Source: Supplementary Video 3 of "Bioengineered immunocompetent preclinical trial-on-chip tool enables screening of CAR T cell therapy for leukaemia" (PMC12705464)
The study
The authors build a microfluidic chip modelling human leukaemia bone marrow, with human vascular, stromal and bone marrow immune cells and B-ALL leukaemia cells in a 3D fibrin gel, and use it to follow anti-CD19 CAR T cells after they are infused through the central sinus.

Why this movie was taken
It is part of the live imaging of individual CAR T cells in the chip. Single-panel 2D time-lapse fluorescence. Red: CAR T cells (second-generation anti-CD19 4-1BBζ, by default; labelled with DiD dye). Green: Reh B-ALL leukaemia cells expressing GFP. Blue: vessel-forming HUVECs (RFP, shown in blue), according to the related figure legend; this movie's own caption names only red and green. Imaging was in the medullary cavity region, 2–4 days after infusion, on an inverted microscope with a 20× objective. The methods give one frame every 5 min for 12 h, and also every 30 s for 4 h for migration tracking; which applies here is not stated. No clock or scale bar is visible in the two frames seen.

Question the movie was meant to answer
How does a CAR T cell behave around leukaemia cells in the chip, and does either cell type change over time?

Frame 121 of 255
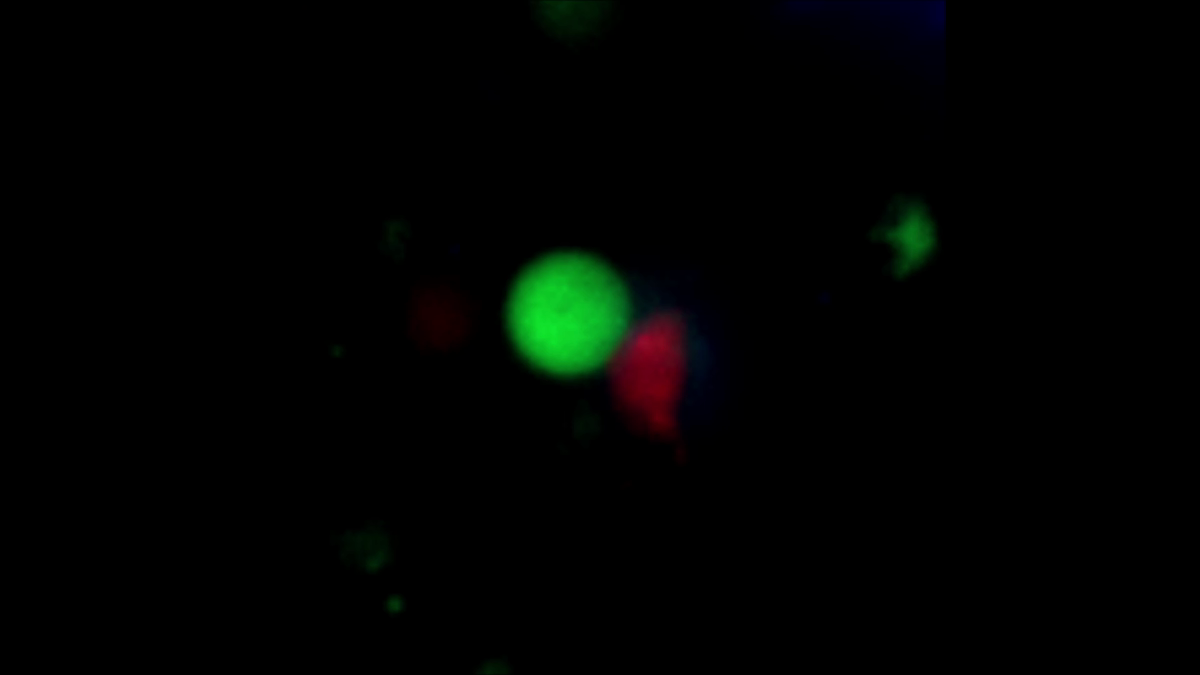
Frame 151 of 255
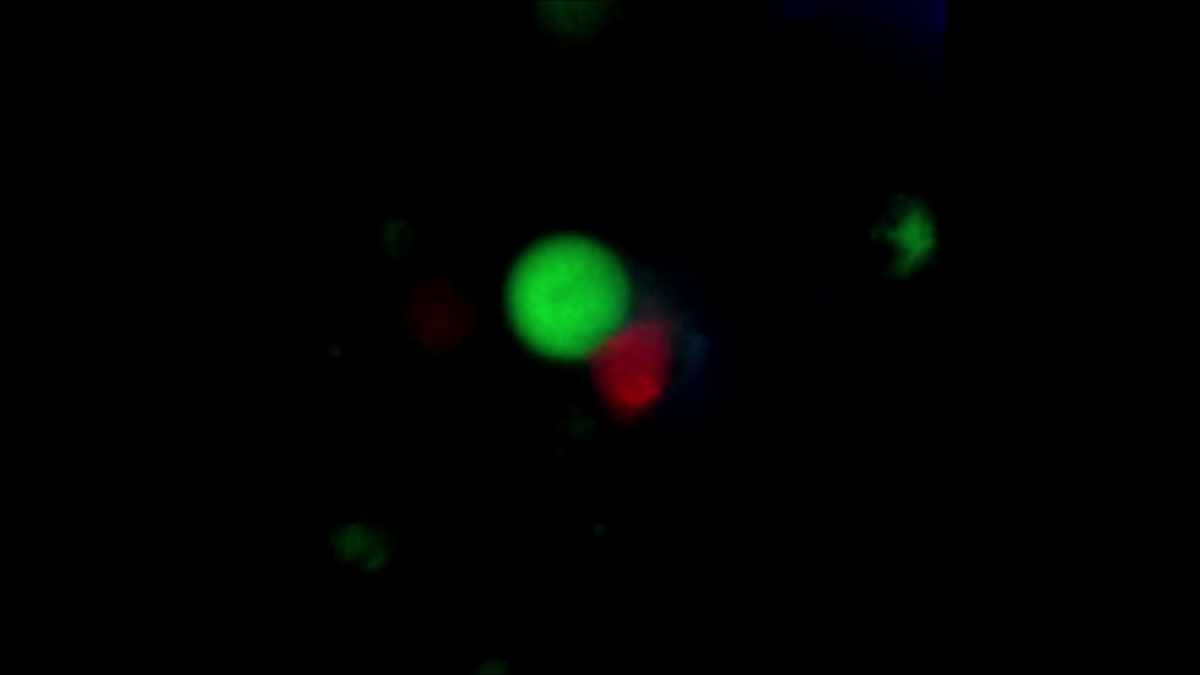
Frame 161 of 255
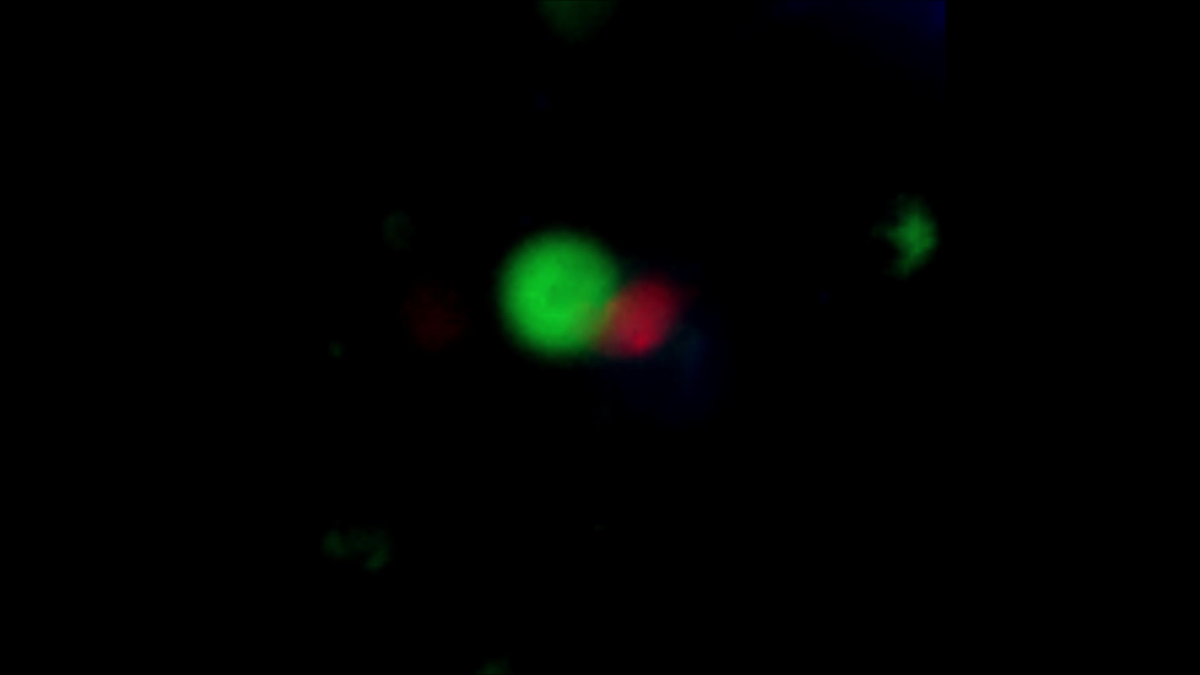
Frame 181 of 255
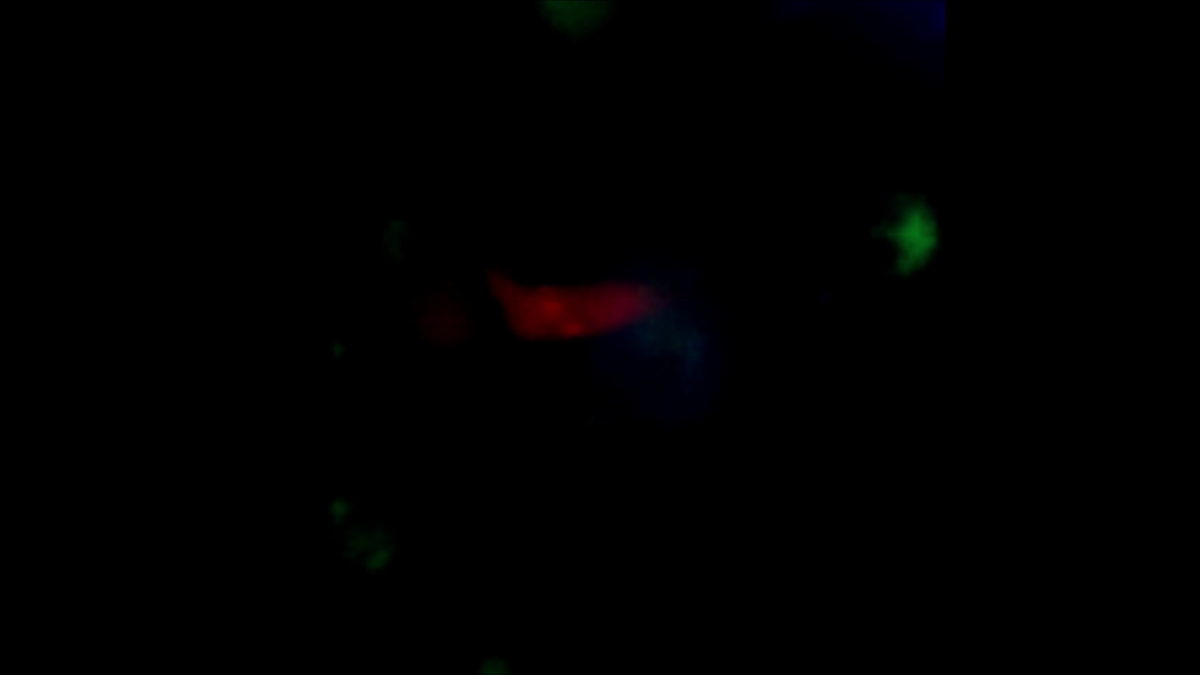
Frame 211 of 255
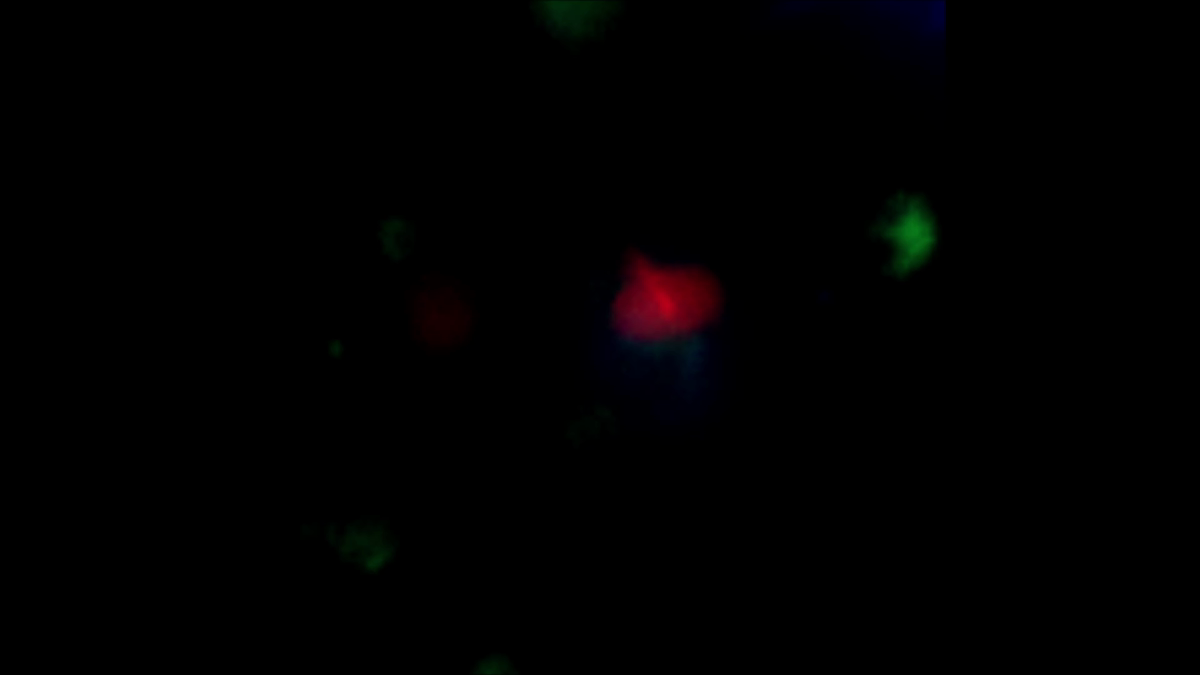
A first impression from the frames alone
Contact switches from flank to overlap shortly before target loss. Seen: through most of the contact the T cell lies beside the target and the target stays intact. From frame 161 it overlaps the margin, and by 172–179 it forms a long band across nearly the whole target; GFP is lost at 181. Inference: contact area, geometry or compression, more than contact time, may set when the lethal hit comes. The T cell could be over, under or indenting the target, and even entry into it (cell-in-cell) is not excluded in 2D. One event cannot show cause.

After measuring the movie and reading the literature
Killer T cell overlaps target before it vanishes
In the one encounter filmed, a CAR T cell that had sat beside a leukaemia cell for minutes stretched across its outline for under two minutes before the green signal vanished, but the leukaemia cell blurred at the same time, so one cell may simply have slid over or under the other.

No test of cause is possible here: one encounter (1 of 1), no depth information, no death dye, and no comparable pair found in sampled frames of four other movies. What can be said is descriptive.

The sequence is real. For most of the encounter the CAR T cell lies on the flank of a round GFP-bright leukaemia cell with almost no overlap. The 255 frames are 51 images each repeated five times, so the late switch is four images: overlap 3, 11, 23 and 36% of the target outline in images 33-36, then all green gone in image 37. The T cell changes shape, its tip extending about 82 px, and the same band remains after the target has gone. Matched by eye to the authors' panels, one image is about 24 s, so overlap lasts 1.5-2 min after some 7-9 min of contact.

As overlap develops the target edge softens from 16-18 to 26-30 px, while one stationary object keeps its sharpness. Blurring an earlier image gives a similar edge. I infer that the T cell passes over or under a target leaving the focal plane. GFP beneath the band is not clearly lowered, against a thick mid-depth inclusion.

Several measurements are less friendly to that reading. The T cell is itself least sharp in image 34. The GFP ratio stays flat where blur should raise it, and the upper-side ratio falls slightly, so shallow indentation or a thin inclusion fits too. Total GFP and half-height radius fall a little more than blur predicts, as in a target already failing. A living target carried out of view would need tens of micrometres of travel in one interval, unlikely but untested. In Video 5 one T cell projects on a K562 body throughout without its loss, though depth is unknown.

Contact geometry or compression may or may not matter; projected overlap is not contact area, and a hit delivered at the flank with delayed leak would look the same. The first two images, lacking a target, resemble the movie's end and are probably misplaced.

The paper prints the same event; its t=12 panel shows overlap and a softer target, but the text read says only reach, recognise and kill. Single-pair CAR T kill timing is known, as are force at the synapse, abrupt GFP loss and in-cell killing. What remains new is one example.

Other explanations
(1) Contact area, geometry or compression sets the lethal hit. For: overlap precedes loss in 1 of 1 event; force is known to help perforin. Against: projected overlap is not contact area; the hit may have been delivered earlier at the flank; one Video 5 pair overlaps without loss, if comparable. Shallow indentation is not excluded (simulated 1.01-1.12 versus 1.13-1.19). About 0.10.
(2) Overlap and softening are consequences of a target already dying. For: r50 57 to 51 px and GFP 19.7 to 16.1 start with the overlap, slightly more than blur predicts. Against: much of it is reproduced by blur plus floor. Compatible with the best reading; about 0.35 as a contributor.
(3) T cell enters the target. For: the band lies inside the outline. Against: a thick mid-depth inclusion predicts a GFP drop not seen, and the band is intact one image later. A thin (half-thickness) inclusion predicts only 1.19 to 1.08 when blurred, close to the data, so it is not excluded. About 0.04.
(4) Target not killed but carried out of view. For: losing focus; no death dye. Against: needs roughly 25-96 um of depth travel in one interval depending on NA and floor (NA not known here). About 0.12.
(5) Stage focus drift. Against: stable single reference and true elongation; it cannot itself lengthen the T cell, but could cause part of the softening. About 0.07.

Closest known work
Nearest opened: PMC11721525, CD19 CAR T single-pair time-lapse with dye loss; CD28z kills within 20 min, 4-1BBz forms long synapses with limited killing by 40 min. Same: timing of dye loss in single CAR pairs. Differs: no overlap geometry in the passages read; this one loss follows about 10 min of contact.
PMC8966475 (opened): CTL spreading, synapse area and traction; reviews force helping perforin (citing Basu 2016). Differs: anti-CD3 surfaces.
PMC9043813 (opened): NALM6 B-ALL targets; primary necrosis as parallel GFP and FRET loss. Differs: geometry not read out in passages seen.
PMC9016064 (opened): NK in-cell killing of carcinoma cells after entry. Differs: thick mid-depth entry is not supported here; thin entry not excluded.
PMC9184626: abstract only, integrin force places lytic secretion. PMC4808403 (Basu 2016): tried, not available.
Left as new: only one example of a late over/under overlap before GFP loss in a fibrin-gel marrow chip; no new mechanism.

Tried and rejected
Bleed-through: rejected, band persists alone in image 37. Whole-field focus loss: not supported by one stable reference. Twenty frames of evidence: only four images. Thick mid-depth inclusion: predicted GFP drop not seen, thin one not excluded. A first band-dip measure gave 0.84, 0.96 and 1.02 in images 34-36; it was edge-biased in image 34 (few pixels) and a 0.1 injected dip gave 0.88 and 0.94 in images 35-36, so it detects a 10% drop; the 0.84 would support indentation if taken at face value. Halo test for an out-of-focus survivor is limited by the black display floor (all rings 0 in images 37 onward). 'Interpretation not supported' in my first draft was changed to 'cannot tell', as nothing here refutes causality.

